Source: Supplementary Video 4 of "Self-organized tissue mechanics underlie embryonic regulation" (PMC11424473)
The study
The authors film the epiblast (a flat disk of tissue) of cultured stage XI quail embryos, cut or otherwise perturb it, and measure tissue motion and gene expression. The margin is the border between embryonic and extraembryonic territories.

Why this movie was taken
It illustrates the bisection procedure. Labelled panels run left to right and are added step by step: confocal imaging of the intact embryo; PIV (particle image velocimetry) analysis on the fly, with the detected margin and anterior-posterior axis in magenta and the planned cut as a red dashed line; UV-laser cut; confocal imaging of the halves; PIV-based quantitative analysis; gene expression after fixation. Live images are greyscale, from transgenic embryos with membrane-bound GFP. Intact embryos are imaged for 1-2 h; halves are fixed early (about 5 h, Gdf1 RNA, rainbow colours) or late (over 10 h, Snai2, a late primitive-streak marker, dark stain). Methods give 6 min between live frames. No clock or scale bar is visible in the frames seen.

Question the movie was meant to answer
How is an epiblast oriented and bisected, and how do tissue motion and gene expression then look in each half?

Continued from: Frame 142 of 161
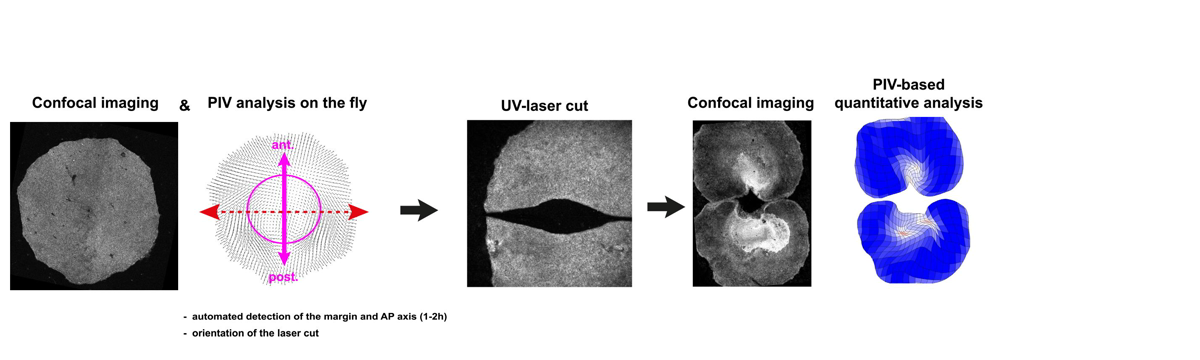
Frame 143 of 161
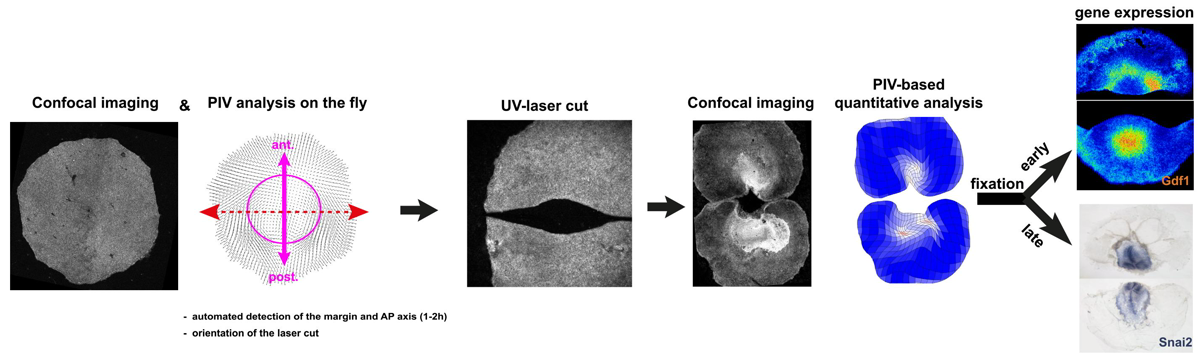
Fixed samples now show molecular signs of axis formation in both halves. The live tissues do not visibly change, and the anterior Gdf1 sample is another embryo: the same image appears in the study's Supplementary Video 3 as a half whose epiboly was suppressed, unlike the fast-spreading half filmed here. In that video, an anterior half left to spread has little Gdf1 and another no clear Snai2, and a spreading-suppressed half given the ROCK inhibitor H1152 lacks the Gdf1 peak. So this stain shows what an anterior half can do when less stretched and still contractile, not what the filmed half became.

In it, Gdf1 traces an arch around a low-expressing embryonic centre, probably the margin, and peaks sharply at one end, beside the cut. In isolated chick anterior halves, Gdf1's homologue likewise switches on in the margin beside the cut, on the right or left equally often (PMC4371885). A severed end therefore probably becomes the new posterior pole, perhaps reinforced by local contraction.

In the posterior half, Gdf1 forms one compact, rounded midline domain, probably retained from its original source. In Supplementary Video 5 such a domain is rounded when the cut edge is free and elongated when it is attached, so shape may reflect mechanics.

In the late samples, both halves carry a Snai2 domain reaching close to the cut, indicating streak formation in each. My doubt about an anterior streak therefore applies to the live half, not to the capacity of anterior tissue.

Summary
The quail epiblast is a tensed epithelial sheet: its rim pulls outward, while flow along the margin reveals polarity before any streak is visible. Over frames 1–19 (about 1.8 h at 6 min per frame), the extraembryonic ring spread (disk area up about 8%) and long, curved PIV tracks formed on both sides of one margin arc, marking posterior; spreading then sped up, adding another 8% over frames 22–28. The laser cut across the embryonic territory (frames 52–66) and through the extraembryonic ring on each side (frames 67–93); the lips recoiled at each stage, so the sheet had been carrying tension. Cutting times cannot be read.

By frame 94 the halves were separate. Over frames 94–142 (nearly 5 h), extraembryonic tissue expanded strongly in both (about 2.4-fold in area by frame 112) and wrapped around the cut until the flanks met or nearly met. The embryonic territories resisted expansion. Two small contracting patches, one beside a groove, appeared only in the posterior half. Fixed samples (frame 143) show Gdf1 and Snai2 domains in both halves, so anterior tissue can probably build an axis, but at least the anterior Gdf1 sample is not the filmed embryo.

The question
The procedure is answered clearly. PIV flow locates the margin and axis (frames 19–42), the cut is drawn perpendicular to that axis (frame 42), and the laser severs the embryonic territory, then the ring on both sides (frames 52–94). Tissue motion is answered partly: both halves expand extraembryonically (frames 94–142), but contraction is clear only posteriorly, and small panels hide the finer flow. Gene expression is also answered partly: frame 143 shows compact Gdf1 in the posterior half, an arch with one strong end in the anterior half, and Snai2 in both. The anterior Gdf1 image reappears in Supplementary Video 3 as a half with epiboly suppressed, so it cannot be linked to the motion filmed here. These are single endpoints without uncut controls in this movie, so neither timing nor cause is established.

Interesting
First, the central cut gaped near its ends while its middle stayed narrow, and cutting the ring then opened a similar area on each side (frames 66–93). The lobe on one side widened by about two-thirds while the opposite ring was being cut. Tension may be greater near or outside the margin than in the embryonic territory; in chick, severing the embryonic–extraembryonic border makes both regions contract (PMC12137940). Confidence is moderate, since cutting depth may vary. Equal, full-depth cuts at several positions, with recoil speed measured, would test it.

Second, the halves' extraembryonic flanks converge and touch, or nearly touch, within about 5 h (frames 127–142). Signals or forces might then pass between them again. Contact is likely but fusion is unproven; junction staining, dye transfer, or culturing halves apart would test it.

Third, the filmed anterior half spreads fast and shows no clear contracting patch, whereas the anterior Gdf1 sample comes from a half kept from spreading. In Supplementary Video 3, anterior halves allowed epiboly show little Gdf1 and no clear Snai2, and H1152 removes the Gdf1 peak. Pull from the spreading rim may therefore oppose a new axis and contractility favour it. Confidence is moderate, from single examples. The one-sided peak fits isolated chick anterior halves, where the Gdf1 homologue starts beside the cut on either side equally often (PMC4371885). Staining the filmed halves themselves, with epiboly measured, would test the link.

